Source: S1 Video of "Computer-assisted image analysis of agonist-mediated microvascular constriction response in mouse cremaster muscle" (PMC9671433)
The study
The authors develop a computer method to measure vessel diameter and blood flow velocity in small arterioles of the cremaster muscle in living, anaesthetised male C57BL/6 mice on standard or high-fat diet, and use it to test the response to histamine. The method compares frames by correlation to judge tissue movement, and uses the variance of each pixel's grey value over time to outline vessels.

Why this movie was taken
It is raw footage of an arteriole, apparently in the basal state, since a separate video is labelled histamine-stimulated. The diet group is not stated. It is transmitted-light intravital microscopy (50x objective, 335–610 nm filter) with no fluorescent marker; contrast comes from the tissue and blood themselves. Single panel, no labels, clock or scale bar. The stated recording is 640 x 640 pixels at 2000 frames/s, 0.34 µm/pixel (field about 218 µm); the file's own frame interval is not stated. Arterioles studied were 20–30 µm wide (about 60–90 pixels).

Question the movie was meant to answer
How do the blood and the surrounding tissue move during the recording, and how clearly can the vessel edges be seen for measurement?

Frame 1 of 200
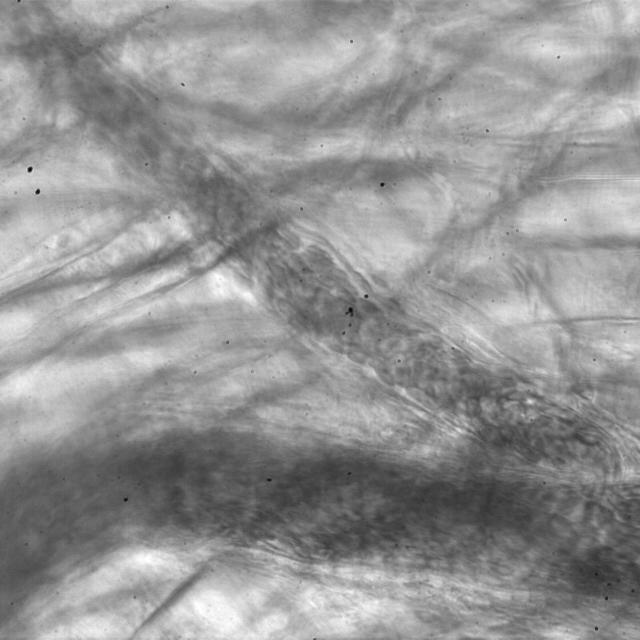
The mouse cremaster is a thin sheet of skeletal muscle fed by arterioles, whose endothelial tube is wrapped in circumferential smooth muscle. Tone in that muscle sets the diameter, and because resistance varies steeply with radius, small changes in calibre strongly alter flow. Arterioles branch repeatedly toward the capillaries and often run beside thinner-walled venules that drain them.

Two blood-filled vessels are present here. The oblique one is probably an arteriole: it is roughly 25–30 µm wide, and pale parallel lines flank its column of blood, as expected of a muscular wall with adventitia. The broader, darker vessel below it, a little over 40 µm wide, meets it at the oblique vessel's bend. It could be the parent arteriole giving off this branch, or a companion venule that only overlaps it; flow direction would settle this. Both are dark because haemoglobin absorbs strongly in this filter band, and the mottling inside the oblique vessel comes from densely packed, overlapping red cells.

The oblique vessel is blood-filled and open, with no obvious focal constriction, but one frame cannot reveal flow, tone or tissue movement. Its wall is clearest in the middle and lower stretch and blurs where the vessel leaves the focal plane and other tissue strands cross it. The recording will test whether moving red cells can mark the lumen's edge against slower tissue motion from heartbeat, breathing or muscle.

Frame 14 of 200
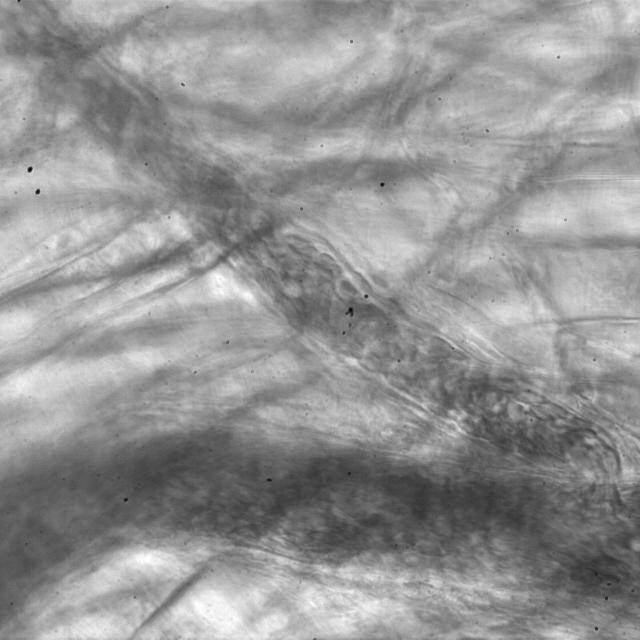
Blood runs along the broader vessel, and part of it turns round the bend and away along the oblique vessel, while the walls hold still. From one frame to the next the red-cell pattern inside the oblique vessel is kept and shifts steadily away from the bend, by about 0.8–1.0 µm per frame in mid-vessel (near 1.8 mm/s if these are consecutive camera frames, about 6.5 ms in all). In the broader vessel cells arrive at about 1.9 µm per frame and continue past the bend. One stream dividing into two is what an arteriole does, so the oblique vessel is probably an arteriolar branch and the broader one its parent, rather than its companion venule.

A fine vessel about 7 µm wide, just outside the oblique vessel's outer wall, also carries cells away from it and splits again, as expected of a terminal arteriole feeding capillaries.

Calibre shows no clear change; smooth muscle changes tone over seconds, so none would be expected. Late in the interval a pale, rounded body about 6 µm across travels with the red cells just past the bend, possibly a plasma gap or a leukocyte. Changing lumen beside a steady wall is the contrast that pixel variance needs, though it is weaker in the defocused upper stretch.

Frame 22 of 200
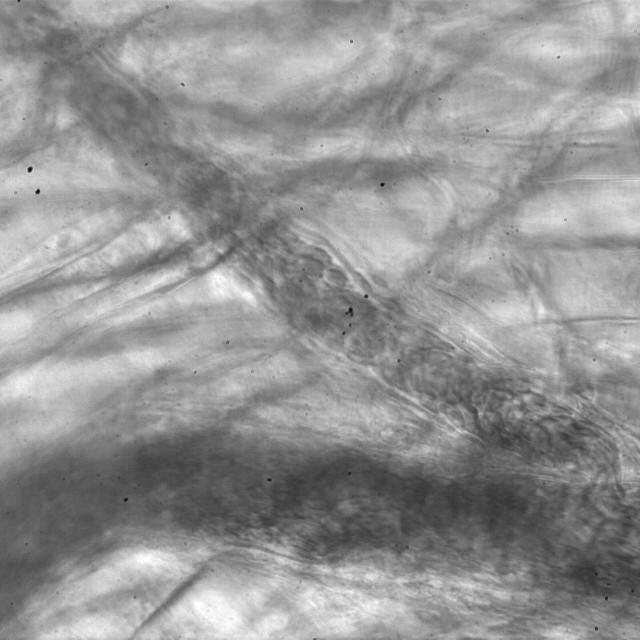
Both vessels stay perfused with no sign of stasis, and the branch keeps drawing blood from its parent. Red cells move along the oblique vessel at about 0.8 µm per frame while its calibre shows no clear change, as expected if resting smooth-muscle tone is steady. The pale body travels on from the bend at about 1 µm per frame and loses definition, so it was a plasma gap or a cell carried with the blood rather than an adherent leukocyte. A larger rounded outline, about 14 µm across, appears downstream near the lower wall in mid-vessel and moves along at the pace of the blood around it; it could be a passing leukocyte or overlapping red cells.

At the bend, curved rows of red cells reach from the broader vessel's edge into the oblique one, which supports a true junction rather than one vessel crossing over the other.

The crossing strands and tissue beside the vessel hold their place and sharpness, so the change seen is nearly all blood. The wall stays easiest to trace in the middle stretch.

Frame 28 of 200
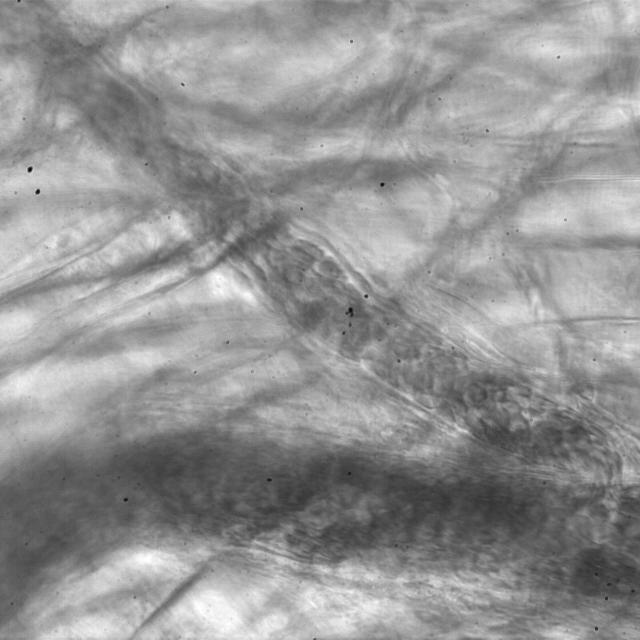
Both vessels stay perfused, and cells near the wall of the oblique vessel move more slowly than those in mid-stream. The large rounded outline near the lower wall drifts downstream and loses definition, so it was a passing cell or a chance overlap of red cells. Past the strand crossing, two rounded outlines roughly 8–10 µm across travel beside the opposite wall. The clearer one covers about 3 µm, or 0.6 µm per frame, against about 0.85 µm in mid-stream. That is about 1.2 mm/s if these are consecutive camera frames, far above the tens of µm per second of rolling neutrophils in cremaster venules (PMC7700516). These are therefore cells swept along in the slower marginal layer, red cells or free leukocytes, and not rolling cells or part of the wall.

At the bend, curved cell rows reach further across the broader vessel's edge, as expected where the parent stream divides. The dark mass beside a pale patch further into the broader vessel stays where it is while cells stream across it.

Calibre and outer wall lines show no clear change. Because even the marginal cells keep moving, grey values vary right up to the wall, which favours a variance-based outline.

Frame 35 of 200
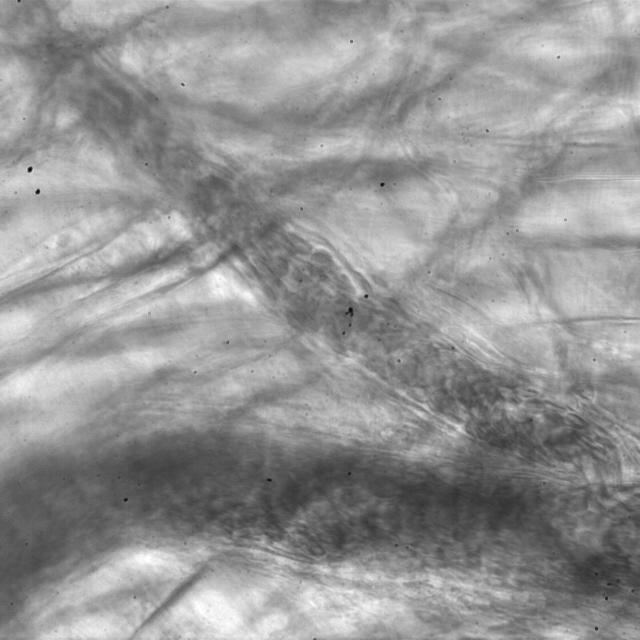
Blood keeps passing from the broader vessel into the oblique one at the bend, which strengthens the case for a branching arteriole. Curved rows of cells run through a wider pale area inside the broader vessel and round into the bend. Cells ahead of and beyond the mouth all move the same way: some turn into the oblique vessel and the rest continue along the parent at about 1.7 µm per frame. The dark mass beyond the pale area changes outline as cells cross it but keeps its place, so it is probably shading from something fixed at another depth, not a packet of red cells.

Further along the oblique vessel, past the bend, a cluster of rounded cells loses its separate outlines as it moves on, probably as red cells tumble and overlap. Of the two bodies past the strand crossing, only a curved outline stays distinct. It slides along the wall by about 4 µm over the interval, so it is a cell in the slow marginal layer rather than a bulging wall cell.

Calibre and outer wall lines show no clear change.

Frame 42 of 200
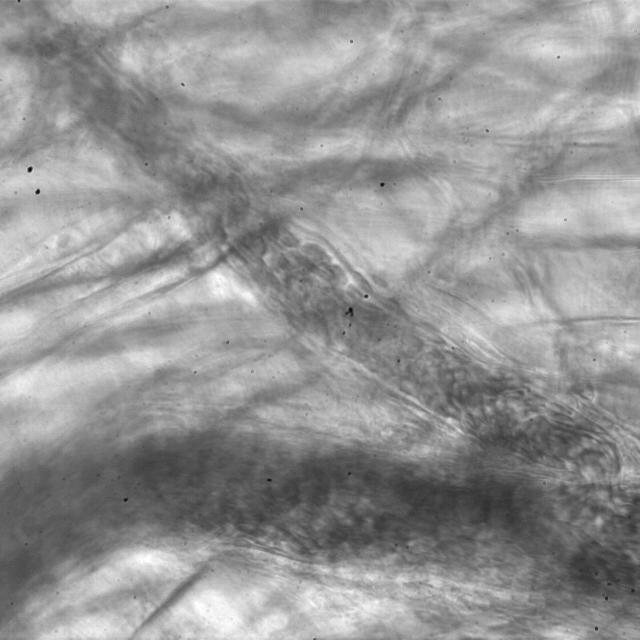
Red cells crowd together as they turn from the parent vessel into the branch. Near the end, curved rows tighten at the bend into nested arcs about 14 µm across against the outer wall, which fits deformable cells being turned and sheared along the curve. Just inside the broader vessel, a small pale spot travels with the stream at about 1.5 µm per frame, passing the mouth of the branch, and so behaves like a small plasma gap or pale cell carried in the parent's flow. Its motion agrees with blood running along the parent and dividing at the bend.

In the oblique vessel just past the bend, two dark patches hold their places while the fine texture streams across them. Fixed shading from overlying tissue or from a thicker column of blood fits better than a plug of stagnant cells.

Past the strand crossing, the single curve has become a scalloped row of rounded outlines beside the wall, as more cells pass in the slow marginal layer. Calibre shows no clear change.

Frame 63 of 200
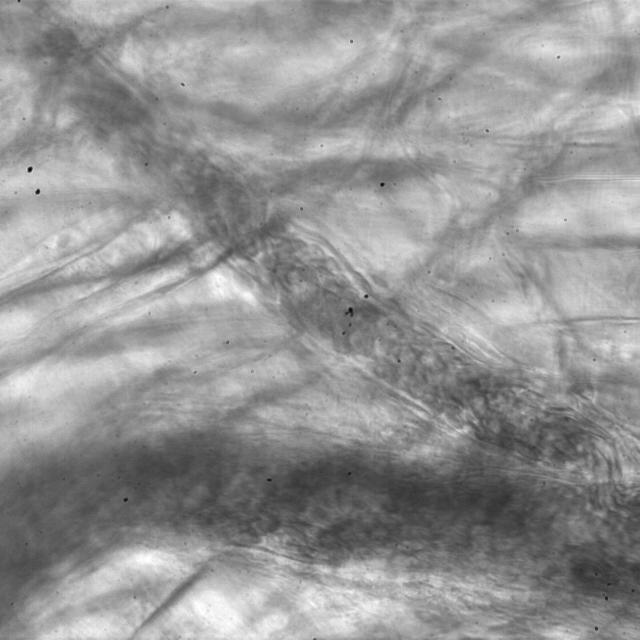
Blood keeps streaming round the bend into the oblique branch, and the wall and strands around it hold still, with no clear change in calibre. The nested ring at the bend is carried downstream by about 8 µm in six frames and breaks up, so it was a group of turning red cells. Several nearly parallel curved lines then follow between the broader vessel's edge and the oblique vessel's outer wall. They recur in the same place because successive files of cells follow the same curve; the cells within them keep moving.

The small pale spot has been swept on along the parent vessel. A larger pale plume brightens in the mouth of the branch and then fades, as expected if cell-poor blood passes. The dark mass further on stays put while cells stream across it, again fitting something fixed at another depth.

Past the strand crossing, the scalloped outlines are replaced while the wall line remains. Cells beside the wall move at roughly half the mid-stream pace, about 0.5 µm per frame, which is enough to carry a whole cell past over this interval.

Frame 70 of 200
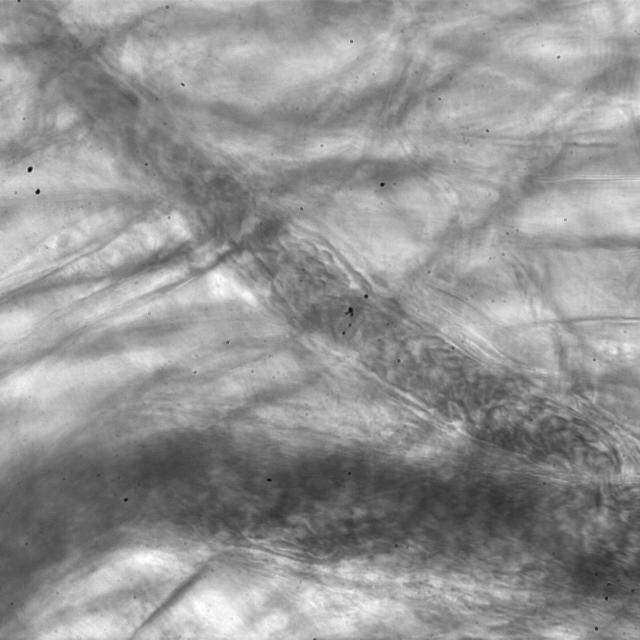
Blood keeps flowing through the bend, where the fixed wall line can now be told apart from cells sliding along it. A short dark arc darkens against the outer wall and seems to hold its place. Because the stream runs along its length, it probably marks a file of red cells passing over the wall's own thin curved line. A small looped outline, about 6 µm across, lies near the inner wall downstream of the bend. It creeps downstream at about 0.7 µm per frame, so it is a cell in the slower marginal blood and not an adherent leukocyte or endothelial nucleus.

In the mouth of the branch, a short dark streak extends a few micrometres into the broader vessel with pale blood beside it. Cells leaving the parent here are probably stretched as they are drawn into the branch.

In the defocused upper stretch, dense patches give way to more even blood, probably because red-cell packing varies along the stream. Calibre shows no clear change.

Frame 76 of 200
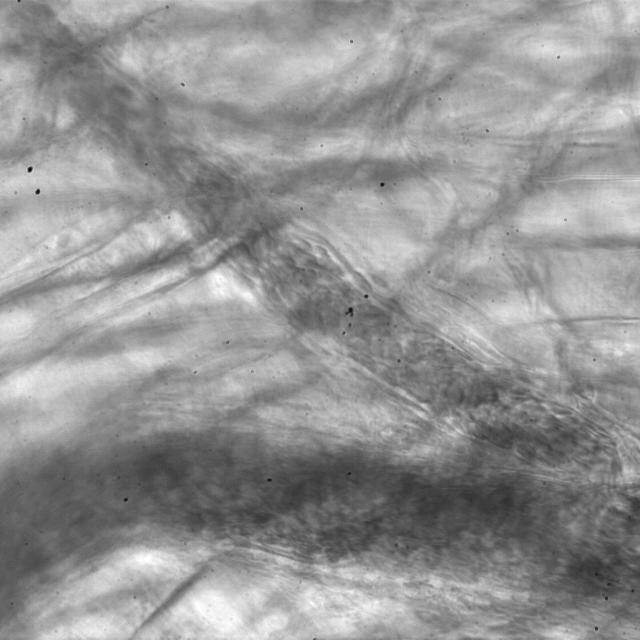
Red cells line up where the parent stream divides, then that order is lost. The dark streak in the mouth of the branch becomes two hooks that flare in opposite directions inside the broader vessel's edge, one bending toward the oncoming parent stream and the other toward its onward course. They shorten and are gone by the end of the interval. Deformable cells drawn into a branch while their neighbours continue along the parent would probably look like this, and the measured flow, from the parent into the oblique vessel, agrees.

The dark arc against the outer wall also fades, leaving a thin pale line, so the dark part was a passing file of red cells and the thin line marks the wall.

Late in the interval, cell texture at the bend looks finer and more smeared while nearby wall lines stay sharp. Just past the bend the cells still advance at about 1.3 µm per frame, so this is more likely a change in the packing or depth of the cells than faster flow. Calibre shows no clear change.

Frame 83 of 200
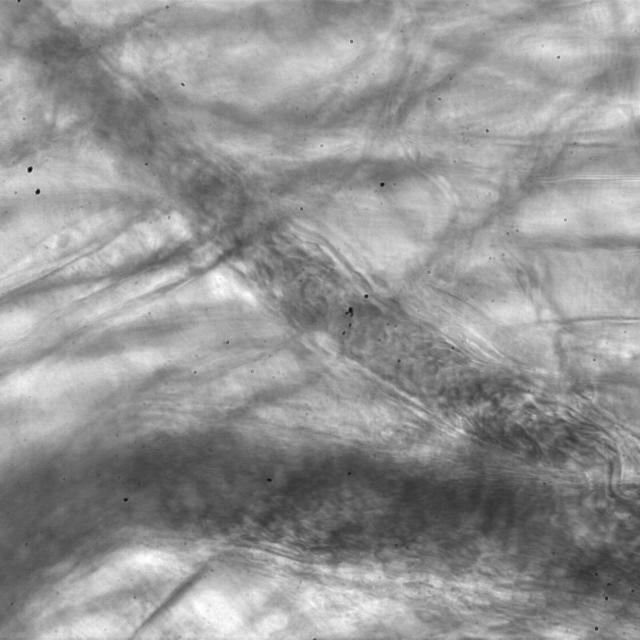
Blood at the bend again draws out into a continuous band that crosses from the broader vessel into the oblique one. Curved rows of cells against the outer wall sharpen through the middle of the interval, and by the end paired dark lines, about 4 µm apart and nearly 20 µm long, run from a hook inside the broader vessel's edge around the corner. Red cells pulled into a file by shear as they enter the branch could produce this, and it supports an open junction between the two lumens.

Faint crosswise bands, roughly 5–6 µm apart, become clearer in the broader vessel near the bend. They drift along with the stream at more than 1 µm per frame, so they are ranks of packed red cells or gaps between them, and not circumferential smooth muscle, which would stay in place.

The two dark patches past the bend stay in place as cells stream across them, and calibre shows no clear change.

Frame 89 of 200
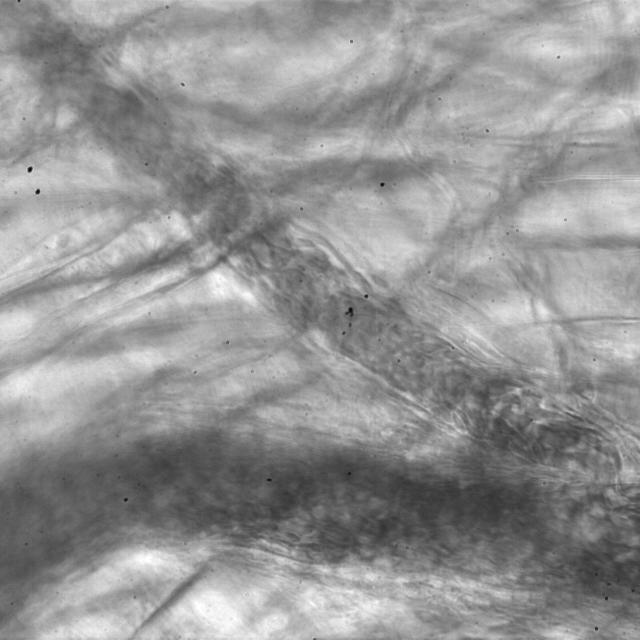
The continuous band of blood at the bend is breaking up, while flow and vessel calibre appear unchanged. The paired dark lines first lose their hook in the parent vessel, then soften step by step into a faint arc against the outer wall, as expected when the tail of a file of red cells is drawn into the branch and loses its alignment. The thin arc that remains follows the wall's own curve.

Just past the bend, a pale, curled outline grows between the two dark patches and moves downstream at about 1 µm per frame, the pace of the surrounding blood. It is therefore probably a plasma gap opening between dense groups of red cells, and not a leukocyte held or slowed by the wall. The upper dark patch thins as paler blood crosses it.

The crosswise bands in the broader vessel fade as the cells that formed them are carried on. Blood still runs from the parent vessel into the oblique branch.

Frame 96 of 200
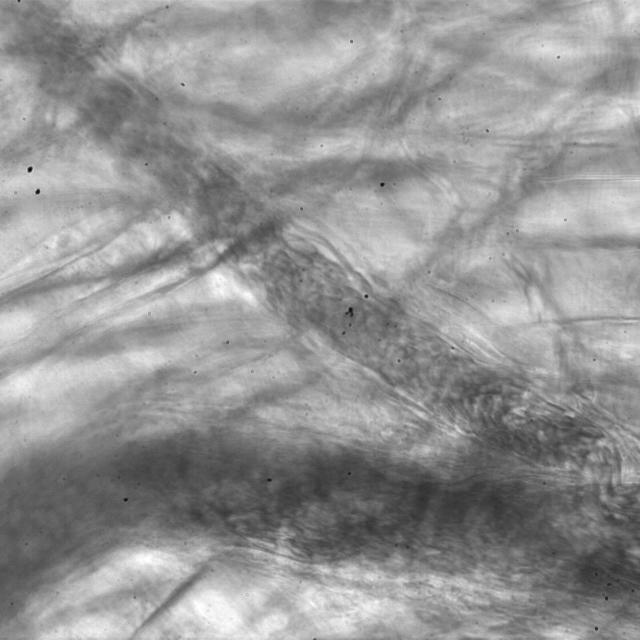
Red cells just past the bend fall into order as they move along the branch. The pale curled outline is carried downstream, stretches and breaks up, and by the end nested curved rows about 3 µm apart cross the upper dark patch. That spacing suits red cells stacked partly edge-on and curving with the stream, and the outline behaved like a passing plasma gap.

At the corner, the faint arc sharpens again into several close dark lines that reach into the broader vessel's edge. They return to nearly the same place because each new file of cells entering the branch follows the same curve beside the wall.

Crosswise bands also return in the broader vessel, roughly 6–8 µm apart. They again travel with the stream, so they report red-cell packing in fast-moving blood and not muscle in the vessel wall. Calibre shows no clear change.

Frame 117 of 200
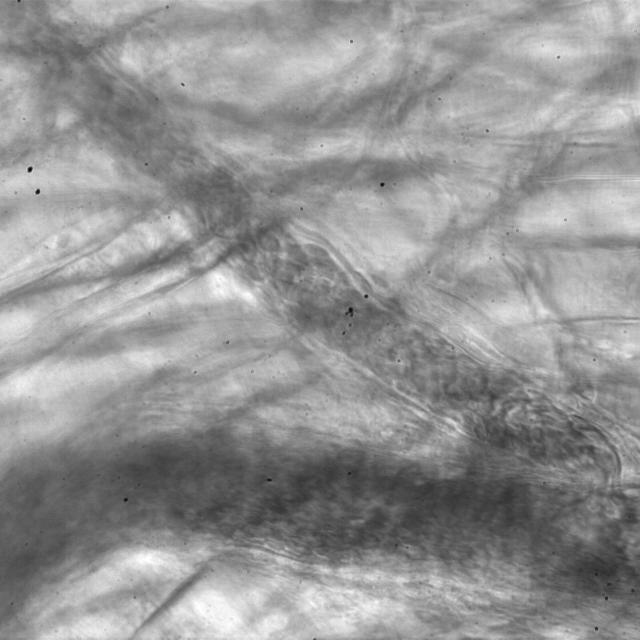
The wall at the bend separates more clearly from the blood turning into the branch. A smooth dark-and-pale arc, about 30 µm long, becomes continuous along the outer wall and lasts through the later part of the interval, while red cells inside it keep moving into the oblique vessel. A thin line on this curve is fixed and so is probably the wall's edge, with a marginal file of cells darkening it from inside.

Past the strand crossing, scalloped outlines show again beside the wall. They slide along it at roughly half the mid-stream pace, so they are new cells in the slow marginal layer rather than bulging wall cells. The surrounding strands keep their place and sharpness.

Just past the bend, the nested rows break up early, as expected of red cells. Pale, rounded patches come and go around the corner, and one about 10 µm across ends just inside the broader vessel, at the mouth of the branch. The broader vessel's crosswise bands give way to lengthwise streaks. Calibre shows no clear change.

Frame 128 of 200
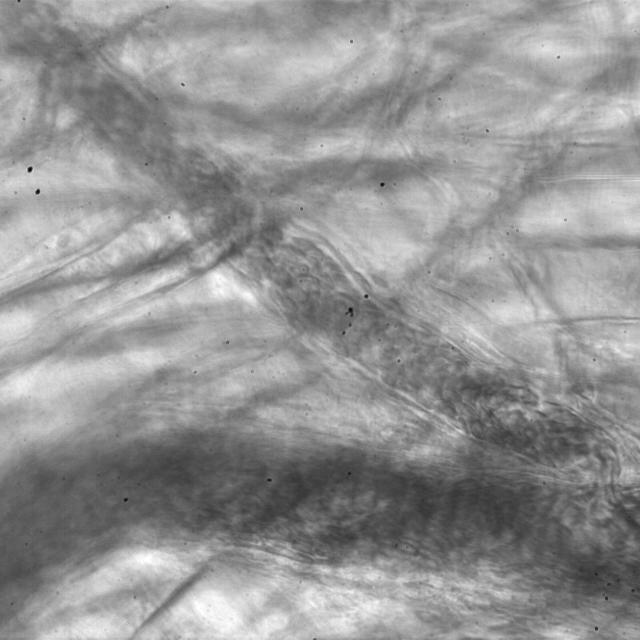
Red cells are drawn from the parent vessel into the branch in converging files, clear evidence that the two lumens join. The smooth dark arc along the outer wall breaks into wavy lines. These first hook back into the broader vessel, and by the end several curved lines, spread over about 15–20 µm of the broader vessel amid pale blood, gather at the corner. Deformable cells collected from a wide stream into a narrower opening would look like this, and tracked texture moves the same way, into the oblique vessel.

The pale wall lines and the thin line along the outer curve hold still while the dark arc changes, so the dark part is marginal red cells and the fixed line is wall.

Just past the bend, the rounded pale area becomes a ragged cleft between dark patches and drifts downstream along the outer side, as a cell-poor gap carried by the stream would. Crosswise bands return in the broader vessel, again moving with its blood. Calibre shows no clear change.

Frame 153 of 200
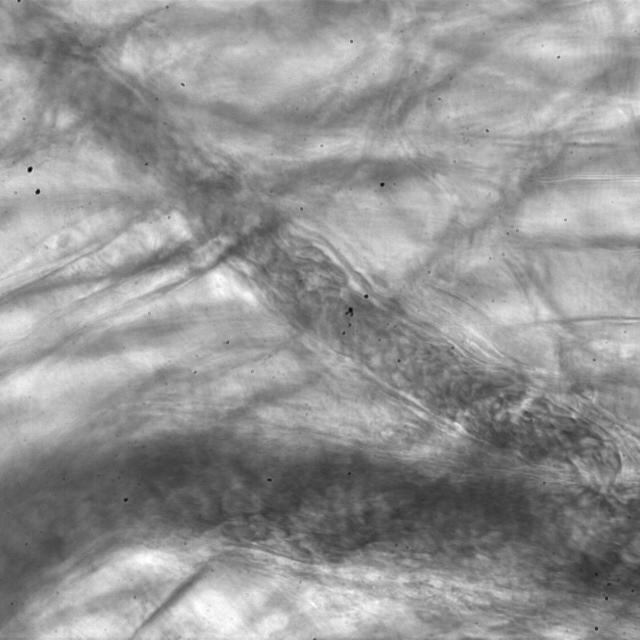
Cell-poor gaps keep forming just past the bend, and they travel away from it along the branch. The pale cleft becomes a compact patch that moves downstream, then merges into arched rows of red cells. A second gap opens near the outer wall and follows at about 0.9 µm per frame, or about 1.8 mm/s if these are consecutive camera frames. The red cells around the gaps move the same way, so blood runs from the broader vessel into the oblique one, as expected of an arteriolar branch.

The later gap becomes a bright streak reaching the outer wall, close to the place outside it where the fine vessel carries cells away. Cell-poor plasma collecting opposite a side branch is possible, but this could also be uneven packing of cells leaving the bend.

At the corner, arcs smooth, multiply and curl inward while outer wall lines hold, as expected of marginal red cells turning along a fixed wall. Calibre shows no clear change.

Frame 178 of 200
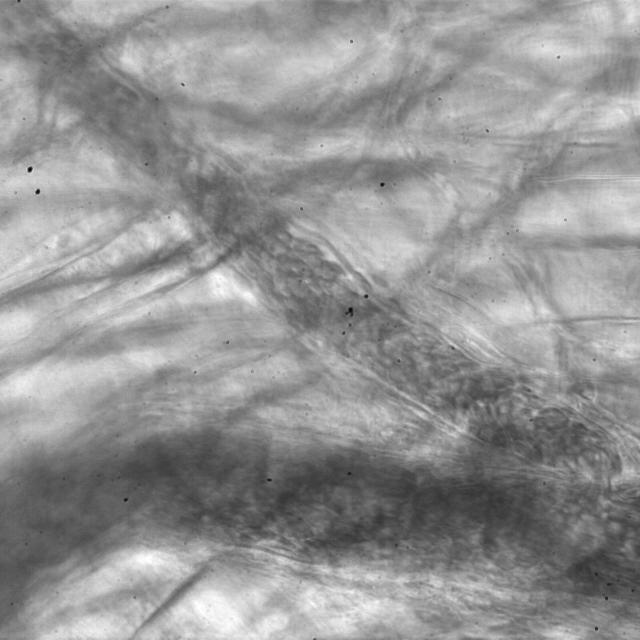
Blood still flows through the bend into the branch, and the cell-poor gap travels with it. The bright streak leaves the outer wall and moves about 11 µm downstream in the first half of the interval while branching into a pale network around dark clumps of cells, then breaks up. Later pale areas appear in nearly the same place because new gaps cross a fixed, paler strip between the two dark patches; this place looks anchored although the blood in it is replaced.

Around it, red cells keep regrouping. By the end, short stripes about 3 µm apart line the inner wall, probably cells seen edge-on, and an oval outline roughly 15 µm long forms beside the pale area; it looks too large for one red cell and may be an overlapping group.

Outside the outer wall, a rounded outline about 8 µm across stays in place, perhaps a perivascular cell or a small vessel seen end-on. Calibre shows no clear change.

